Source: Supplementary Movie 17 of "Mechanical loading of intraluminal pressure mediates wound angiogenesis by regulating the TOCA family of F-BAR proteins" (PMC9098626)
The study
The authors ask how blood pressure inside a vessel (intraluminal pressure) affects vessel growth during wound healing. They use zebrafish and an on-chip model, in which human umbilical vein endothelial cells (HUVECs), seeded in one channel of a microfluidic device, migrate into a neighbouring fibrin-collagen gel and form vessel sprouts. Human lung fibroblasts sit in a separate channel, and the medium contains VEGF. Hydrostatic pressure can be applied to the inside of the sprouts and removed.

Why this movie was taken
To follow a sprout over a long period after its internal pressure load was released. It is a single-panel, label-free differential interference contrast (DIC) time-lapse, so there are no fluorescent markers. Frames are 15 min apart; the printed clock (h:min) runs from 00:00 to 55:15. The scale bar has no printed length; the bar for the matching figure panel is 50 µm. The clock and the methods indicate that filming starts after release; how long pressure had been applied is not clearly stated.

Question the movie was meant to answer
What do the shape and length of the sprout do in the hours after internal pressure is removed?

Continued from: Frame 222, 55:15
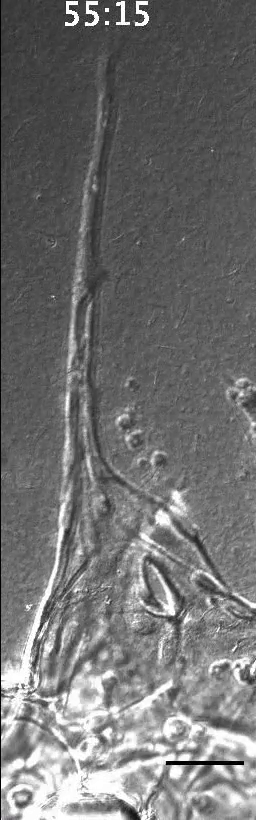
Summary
HUVECs invade the gel toward VEGF as a sprout: leading cells protrude and pull, followers extend the wall behind them, and outward fluid pressure is opposed by wall tension and gel elasticity. Filming began after pressure release. The pointed sprout withdrew about 25 µm in two steps, half in the first half hour and the rest by about 02:30, becoming a blunt dome. For the next day the front stayed near that position while leading cells repeatedly made points that failed: brief ones at 04:15-11:00, faceted corners and short spikes at 13:15-16:30, lost by 17:15, and an apical process present by 25:45 but gone by 30:15. A shoulder spike, faint at 27:30, became the lasting tip. It lengthened to 30:00, then lay about 60 µm farther on in the next frame and gained little after 32:00. After consolidating (35:45), it grew in steps. From about 44:00 the shaft root opened into a wedge and paired outlines spread tipward, probably follower cells moving in, although an open lumen was not shown. By 55:15 a long, slender extension was holding its length. Distances assume a 50 µm bar.

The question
After release, this sprout first shortened by about 25 µm and rounded (00:00-02:30), stalled for about a day with failed protrusions, then elongated strongly (27:30-55:15). It finished roughly 250 µm beyond its starting tip. Its shape changed from a broad cone to a dome, then to a thin shaft on a base that stayed broad, so slenderness came mainly from new growth rather than overall narrowing. Supplementary Movie 16 appears to show the same sprout at release itself, when one branch narrowed abruptly by about 14% and its walls roughened; that recoil was over before this movie began. The movie answers clearly what this sprout did, but only partly what release does: there is no loaded control over the same hours and only one sprout. It fits pressure restraining elongation through lumen expansion, as later work with this kind of assay reports (PMC12304211), but cannot prove it.

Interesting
Tip selection: several protrusions failed before one shoulder spike persisted while its apical neighbour disappeared. This could reflect Notch-mediated competition or simply better adhesion. I am sure of the sequence, not the mechanism. Live Dll4/Notch reporters, Notch inhibition and traction microscopy could separate these.

Burst, then filling: the tip ran about 90 µm in 75 minutes by the clock, but two thirds of that fell between 30:00 and 30:15, when the base and front wall also changed as much as they usually do in two to four hours. Missing frames are therefore a serious possibility, and the speed should not be trusted; the slower growth and later thickening of the shaft are firmer. The original frame times would settle this, and mosaic membrane and nuclear labels would show whether one cell stretched ahead of followers.

Persistent enclosure: a closed outline inside the sprout survived 55 hours, rounding early and later narrowing toward the base. It is probably a gel island between fused branches, because in Supplementary Movie 16 it widened as the branches on either side recoiled. Labelled fibrin, VE-cadherin staining, confocal stacks and perfused dextran would confirm this and show whether the shaft has a lumen.

